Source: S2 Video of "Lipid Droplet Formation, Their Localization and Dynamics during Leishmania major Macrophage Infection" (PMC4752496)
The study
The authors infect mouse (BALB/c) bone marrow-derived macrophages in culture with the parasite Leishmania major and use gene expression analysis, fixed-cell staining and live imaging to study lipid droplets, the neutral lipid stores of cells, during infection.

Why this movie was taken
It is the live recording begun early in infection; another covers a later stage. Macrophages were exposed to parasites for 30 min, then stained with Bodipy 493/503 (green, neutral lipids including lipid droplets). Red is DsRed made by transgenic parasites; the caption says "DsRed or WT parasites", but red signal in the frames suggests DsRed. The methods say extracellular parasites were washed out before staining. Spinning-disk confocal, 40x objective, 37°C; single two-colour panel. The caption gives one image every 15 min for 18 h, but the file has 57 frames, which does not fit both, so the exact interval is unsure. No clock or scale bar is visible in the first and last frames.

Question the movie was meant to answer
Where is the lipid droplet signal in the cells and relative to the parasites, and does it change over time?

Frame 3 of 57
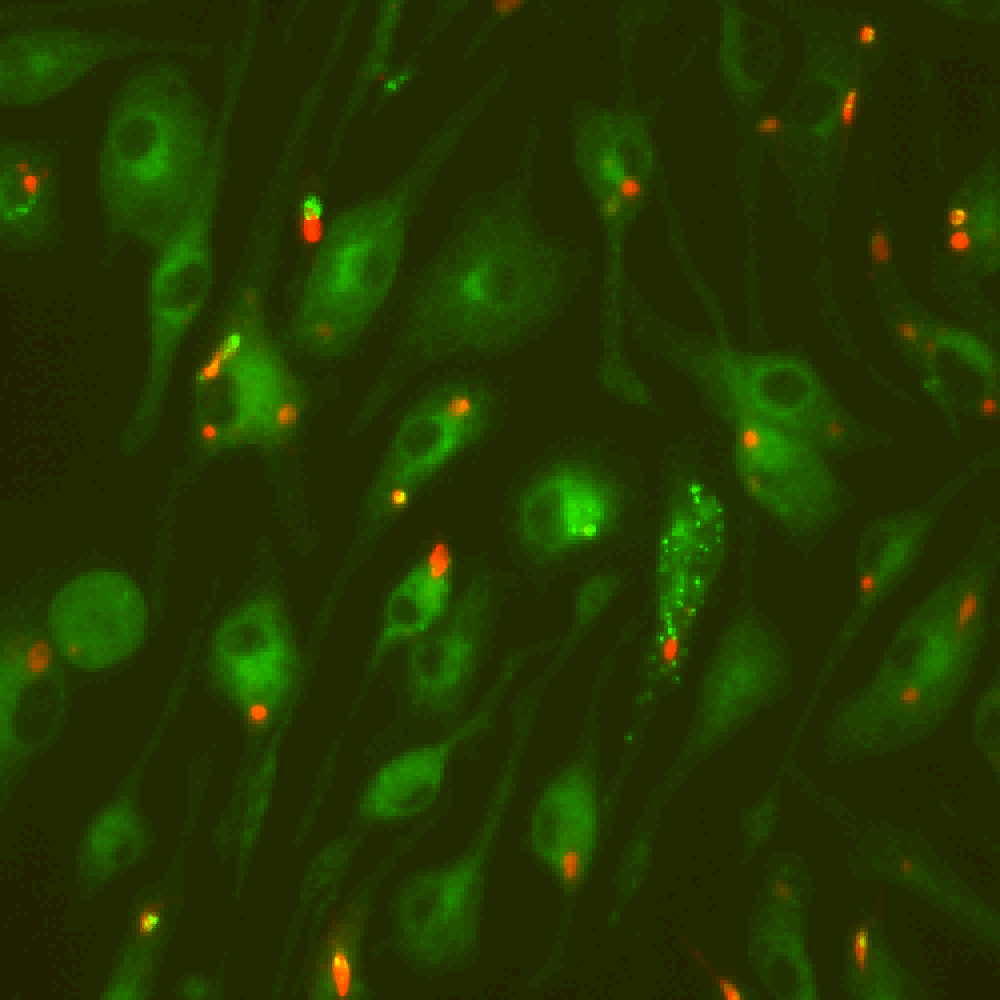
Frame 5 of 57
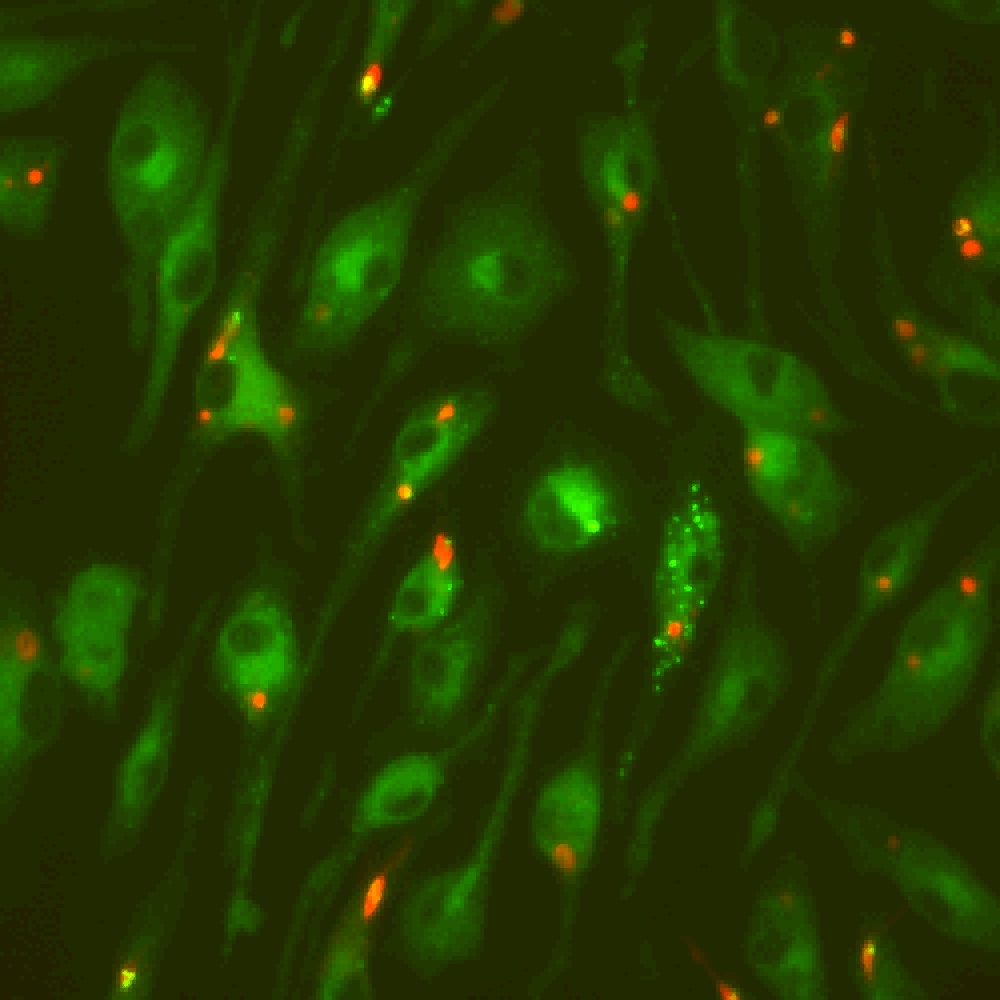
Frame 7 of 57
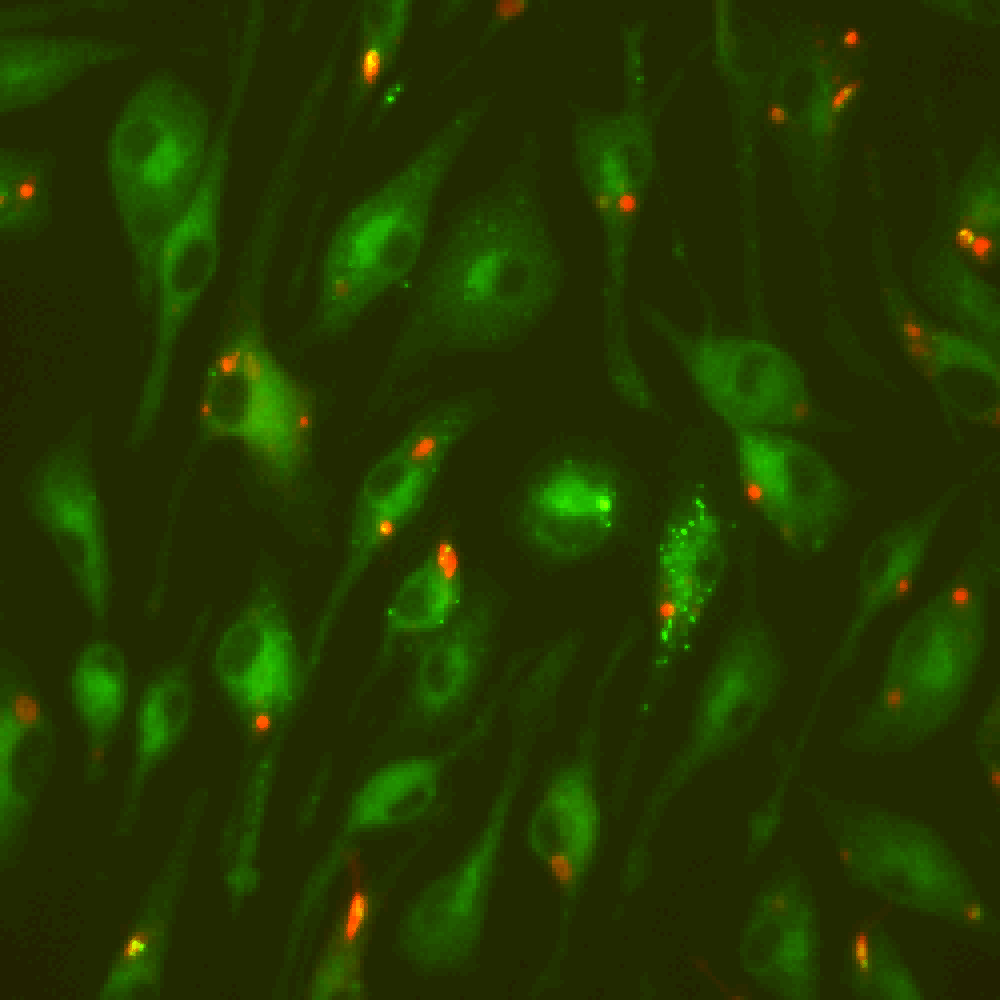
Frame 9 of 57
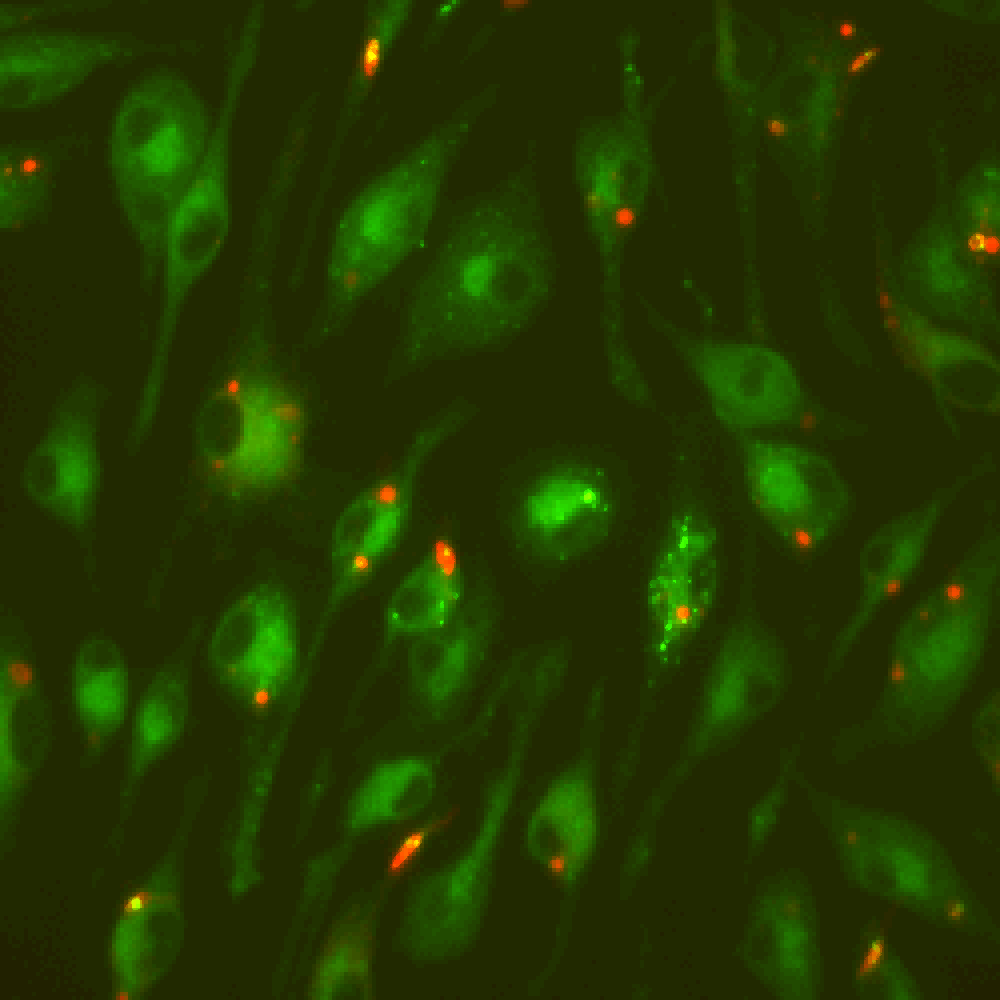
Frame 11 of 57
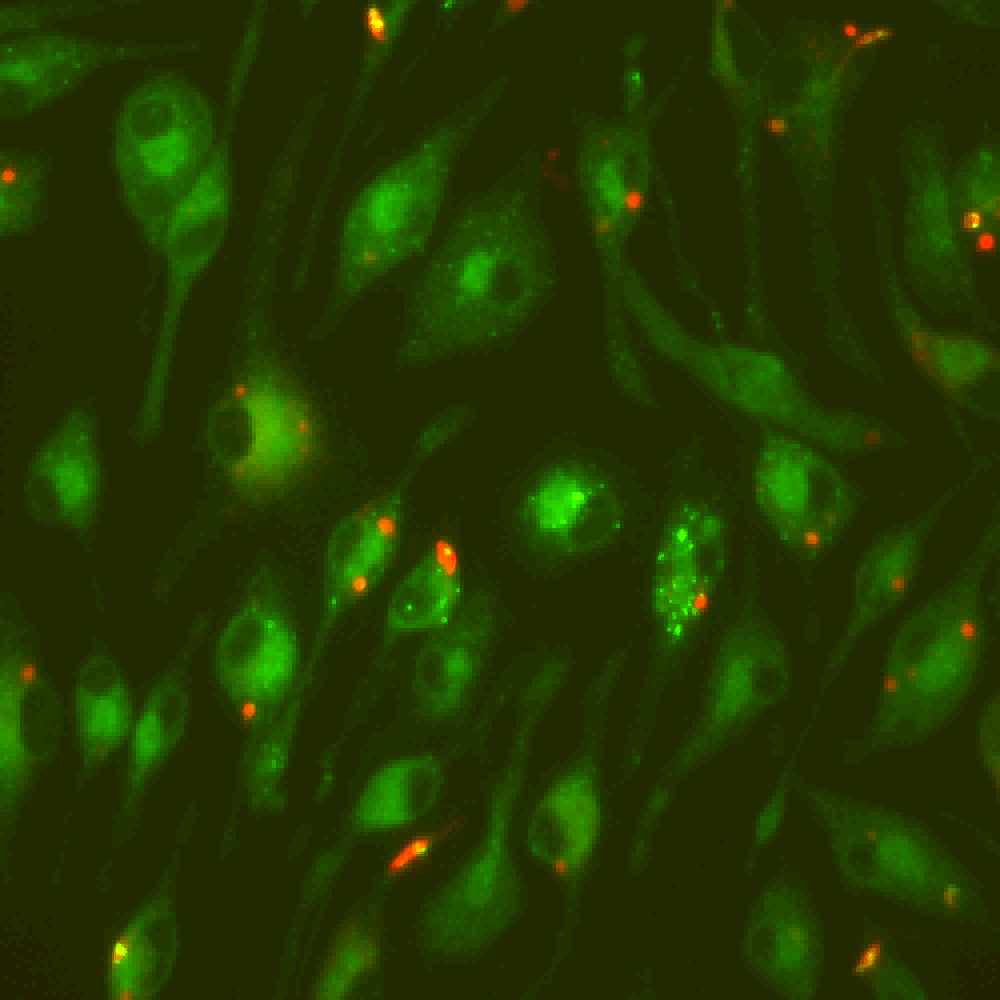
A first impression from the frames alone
Parasites in one macrophage fade together, while parasites in a nearby macrophage stay compact. Seen: the separate DsRed spots around the nucleus of the multiply infected cell shrink over the same frames (about 5-14) and become a smooth haze. My notes measured total DsRed in that cell as conserved. Over the same period both parasites in the nearby doubly infected cell stay compact. A second haze-forming host lies near the free-looking promastigote, and several other macrophages at the field edges also carry diffuse DsRed. Inference: parasite fate may be set by the host cell (its activation or lysosomal state) rather than parasite by parasite. Alternatives are a shared vacuole, or parasites already damaged when taken up together.

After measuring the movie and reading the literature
Parasites dissolve one by one inside one macrophage
In one macrophage, four red parasites faded one after another over about ten frames while their red colour spread through the cell, whereas two parasites in a nearby cell remained visible as spots to about frame 38; too few cells were filmed to show that the host cell decides.

Leishmania promastigotes taken up by macrophages either convert and persist or are destroyed. This movie, made to follow lipid droplets, appears to show destruction in some hosts, but it has no viability or lysosome marker, so death is inferred.

In one triangular macrophage four red parasites lie around the nucleus at frame 3. By frame 13 their compact red has fallen from 772 units to zero, while the red of the whole cell stays within about 7%. The red spread through the cell around an unstained nucleus. It is not leakage from the green dye: equally green pixels in other cells carry about a ninth of the red. Conservation was measured in this cell only; two more hosts, one with a single parasite, look alike by eye.

The first reader's observation holds, with two corrections. The parasites fade one after another, not in step: two halve at about frames 6-7, the others at about 9-10. And the nearby spindle cell is not permanently different: its two parasites remain distinct to frame 38 while shrinking, and are gone by frame 50 after the cell rounds, with weak haze from about frame 11. Haze also does not mean that a host has cleared its parasites, because hazy hosts in the late movie hold many.

Does the host decide? I cannot tell. Of seven multi-spot hosts picked by hand, two lost their spots early together, four kept them long, and one looks discordant, keeping a bright rod to the end while its other spot went, although that rod may be outside the cell. Loss times cluster within hosts (p=0.0016; 0.042 without the triangular cell), but the hosts were chosen after viewing, many times were read by eye, and spots in one cell share rounding, depth and light. Uptake of already damaged parasites explains the data at least as well: stationary-phase cultures were used and haze was present at the first usable frame. Focus change is unlikely as the main cause, since spots dim before the cell rounds at frames 7-10.

The paper passages and figures read do not report this. Stage-dependent destruction of DsRed2 L. major in mouse macrophages is known. For Listeria, a two-colour test found independent fates within a host. What remains is a likely case of ordinary parasite digestion, seen well in one cell. Deciding host control needs many multiply infected cells, scored blind, with a viability reporter and a lysosome marker.

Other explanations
Parasites already damaged when taken up: stationary-phase cultures were used and haze was present at f3. Explains the data at least as well as host control; about 40%. Against: nothing in the movie excludes it.
Independent digestion, host grouping by chance: only 2 of 7 hosts show early joint loss; about 25%.
Focus loss or cell rounding: the cell rounds at f7-10. Against: spots dim from f3, one by one, with nearby spots sharp and the nuclear edge crisp; about 10% as main cause. It likely contributes to the late joint loss in the spindle cell (f38-42).
Photobleaching: a parasite near (628,184) was flat over the same window (372 at f3, 378 at f16), but others fell slowly without clear dissolution (256,708: 462 to 241), so some bleaching or slow loss is present; it cannot explain conserved total red.
Bleed-through: rejected. Host autofluorescence: unlikely to keep the total constant as spots vanish; about 3%.
Shared vacuole: four separate, staggered spots argue against one vacuole; about 10%.

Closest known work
Nearest opened: PMC2998430 (passages), live imaging of L. major-DsRed2 in mouse bone marrow macrophages; in their own vacuoles log-phase promastigotes were destroyed and metacyclic-enriched ones became amastigotes. Same: species, reporter, host, early stage-dependent destruction. Differs: co-infection with L. amazonensis. What is left as new: staggered loss of several parasites in one host with conserved red spreading through it.
PMC10478088 (passages): Listeria in macrophages, two-colour test; fates in one host were statistically independent. Same question, opposite answer to host control, different pathogen and outcome (replication).
PMC2684641 (not opened, search opening only): non-viable promastigotes accompany viable L. amazonensis metacyclics; fits the damaged-parasite rival.
PMC3445913 (not opened, search opening only): promastigotes inhibit phagolysosome biogenesis.
No paper on per-host clustering of Leishmania loss times surfaced in eight open-access title and abstract searches.

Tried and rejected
Bodipy bleed-through (rejected). Repeated frames: frame 2 red is a copy, outside the window used. Automatic whole-field tracking gave swaps and jumps onto haze; tracks in the triangular cell after about f12 and one spindle-cell track after f5 were unusable. The large bright body beside the spindle cell is bright to f37 and absent at f38, leaving small remnants; it probably left rather than dissolved. Haze as a marker that all parasites are lost: rejected, since S3 and the spindle cell show haze with compact parasites.

